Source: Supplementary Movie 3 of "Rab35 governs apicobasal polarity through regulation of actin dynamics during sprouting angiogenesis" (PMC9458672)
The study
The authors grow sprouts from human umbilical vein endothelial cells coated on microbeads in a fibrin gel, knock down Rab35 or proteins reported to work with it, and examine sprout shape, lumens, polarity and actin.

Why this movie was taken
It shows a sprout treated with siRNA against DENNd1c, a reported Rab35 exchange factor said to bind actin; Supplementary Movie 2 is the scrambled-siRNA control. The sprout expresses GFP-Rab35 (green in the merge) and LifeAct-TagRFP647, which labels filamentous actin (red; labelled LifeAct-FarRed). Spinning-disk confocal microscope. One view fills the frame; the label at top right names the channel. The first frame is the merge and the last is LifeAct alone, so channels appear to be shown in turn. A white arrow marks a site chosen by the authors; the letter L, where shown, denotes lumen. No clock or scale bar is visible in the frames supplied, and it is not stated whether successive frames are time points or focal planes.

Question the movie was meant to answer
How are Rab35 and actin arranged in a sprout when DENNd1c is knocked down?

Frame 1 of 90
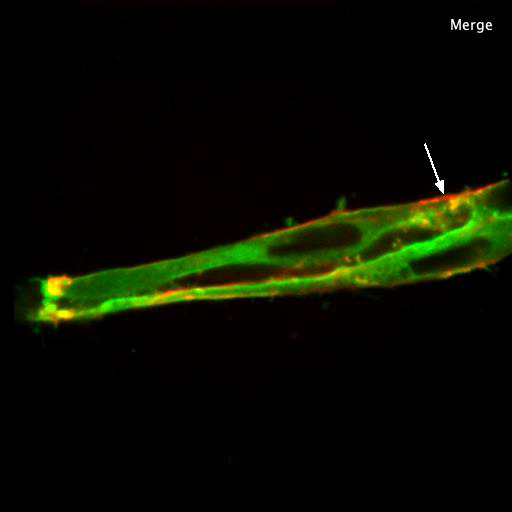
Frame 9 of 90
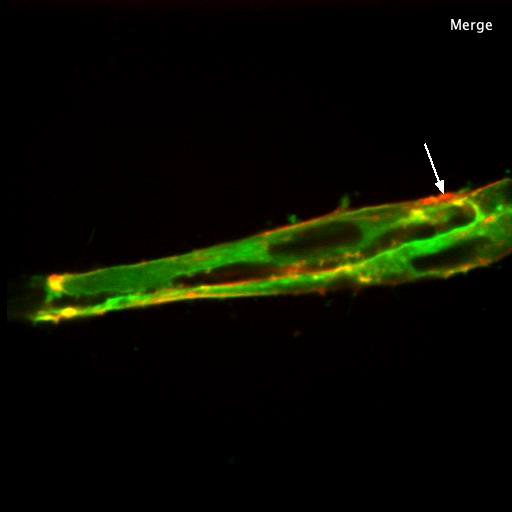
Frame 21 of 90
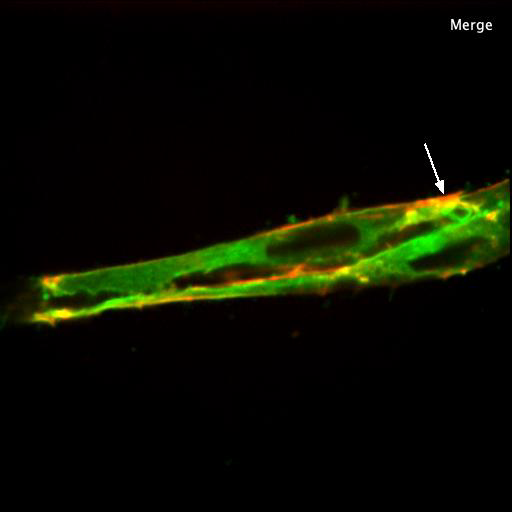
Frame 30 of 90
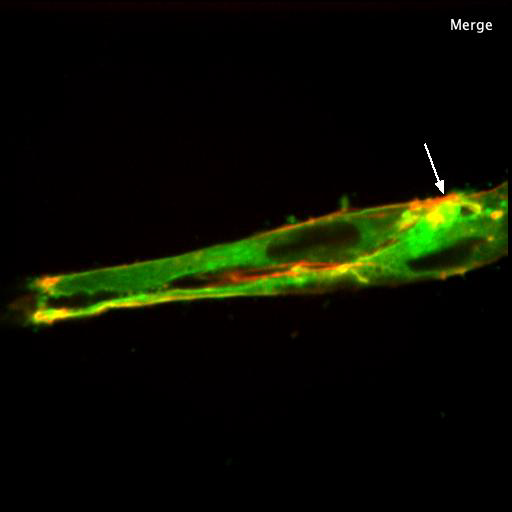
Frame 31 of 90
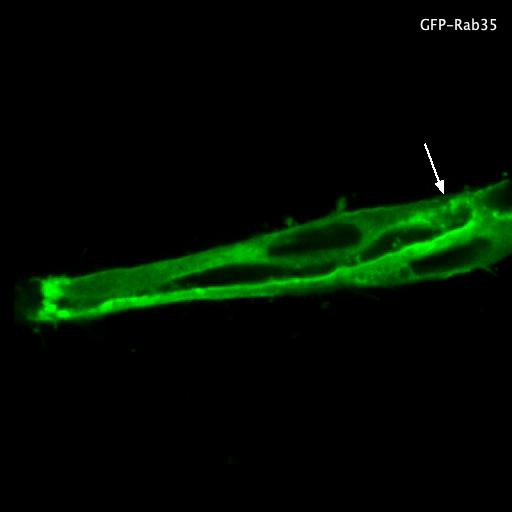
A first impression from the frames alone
The actin-rich, Rab35-poor state after DENNd1c siRNA is transient: Rab35 joins the same actin accumulation later. Seen: in frames 1-13 the outer edge of the arrowed patch is dominated by LifeAct, with weak GFP-Rab35. From about frame 16 a doubly labelled spot appears at its far end. By frames 23-30 most of the thickened patch carries both markers, and only a thin outer strip stays LifeAct-dominant. Inference: if DENNd1c were the only tether of Rab35 to actin, the mismatch should persist. Slower arrival, residual DENNd1c, another exchange factor or shared folded membrane would all give a delayed overlap. A single snapshot of this site could therefore support either separation or overlap, depending on when it was taken.

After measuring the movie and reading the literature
Rab35-rich pocket fills beneath persistent actin strip
At one site in one DENNd1c-siRNA vessel sprout, later overlap of Rab35 and actin formed mainly where a Rab35-lined pocket filled in, while 290 of 331 pixels of the early actin-dominant strip stayed actin-dominant.

An endothelial sprout treated with siRNA against DENNd1c has an actin-rich patch on its outer edge, and the first reader saw Rab35 join that patch late. Later overlap is real; that the same actin gains Rab35 holds for few of its pixels. This is one site in one sprout. There is no membrane marker, z-stack, rescue or second live knockdown sprout, so cause and the role of DENNd1c are untested.

The film is one 30-point sequence shown as merge, Rab35 and actin. Stable sprout width and nucleus-like oval favour time over depth, though the series drifted sideways and focus drift cannot be excluded. Doubly bright pixels rise from 189-250 in frames 1-13 to 886 at frame 29, while Rab35 elsewhere barely changes.

Early on, a dark pocket lined by Rab35 lies beneath the actin strip. From about frame 16 it appears to narrow and a Rab35-bright mass takes its place. Actin spreads inward too. Of 331 pixels that were actin-dominant early, 290 remain so and 22 reach near parity, 20 of them at the right end. Against this reading, Rab35 in the strip's core rises 45% while actin rises 25%, and overlap exceeds the area expectation by 1.5-1.7 fold at frames 16-22. That excess is 1.2 late and 1.4-1.5 early. Blur, a small membrane protrusion or limited true arrival could each explain the strip's gain; I did not separate them.

The order is undecided. Rab35 reached half-rise first in 78% of 734 pixels, but that lead is absent in the 80 unsaturated ones, and actin led in 58% of 158 pixels on the left. Doubly labelled spots exist from frame 1, and 6 of 8 other strong actin patches carry Rab35 at frame 1. So a uniform Rab35-poor actin state was not present; some Rab35-poor patches do persist to the end.

No pocket closure was seen in the scrambled, DMSO or CK-666 sprouts. With one event, chance is not excluded.

The source paper, which is the nearest work I opened, already shows the end state: fixed knockdown sprouts with accumulations rich in both markers, and reduced rather than abolished Rab35-Arp2 colocalization. What is left as new is a single-site time course. Actin recruitment to invaginated membrane pockets is known. The result is a modest caution against reading a tether from two-colour overlap without a membrane marker.

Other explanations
1. Delayed Rab35 arrival on the same actin (first reader), about 12% as main cause. For: core GFP +45% against LifeAct +25%; right-end pixels; whole-patch G/R 0.61 to 0.99. Against: only 22/331 early actin-dominant pixels pass 0.9; Rab35 does not lag in most new pixels.
2. Focus or axial drift bringing another plane into view, about 20%. For: the left field edge moves about 15 px and a 2-px black margin appears at right from frame 21, so the series drifted and was probably realigned; no volume data. Against: widths, oval and cables elsewhere stable.
3. Display saturation or bleed-through alone, about 3%. For: clipping in both channels. Against: many GFP-saturated pixels have low LifeAct (5th and 25th percentiles 20 and 62).
Variant of the main explanation: actin recruited onto an already Rab35-rich collapsed membrane. For: Rab35 half-rise first in 78% of 734 pixels. Against: no lead in 80 unsaturated pixels; opposite order in the left 158. Undecided.
Residual DENNd1c or another exchange factor: not testable here.

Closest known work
Nearest: PMC9458672 (source, opened). Same: Rab35/actin accumulations after DENNd1c siRNA; partial loss of Rab35-Arp2 colocalization. Left as new: only the time course at one site. PMC9944300 (opened passages): inverse blebs/giant vacuoles, with actin and myosin recruited on the invaginated membrane; cell protrusions reabsorbed by actin-dependent contraction; no Rab35 or DENNd1c in the passages read. PMC5902610 (opened passages): RAB35 drives actin-rich circular dorsal ruffles; other cells, no arrival order found there. PMC7603353 (search opening only): endothelial blebbing. PMC6485462 (Gebala 2016, inverse blebbing in angiogenesis): not available, known only through PMC9944300.

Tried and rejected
Focal stack as the main reading: unlikely (stable widths and oval), but focus drift remains at 20%. Global brightening: rejected (GFP elsewhere 91 to 96). Bleed-through alone: rejected. 'Rab35 first': withdrawn, absent in unsaturated pixels. My earlier phrases 'overlap barely exceeds chance' and 'no trend' in the second band were too strong and are replaced by the full values. My earlier remark that other actin patches carry Rab35 is narrowed to 6 of 8 at frame 1. Label and arrow entries in the patch list were ignored; the arrow tip may touch a few mask pixels. CK-666 frame 9 has a brightness jump and was ignored.

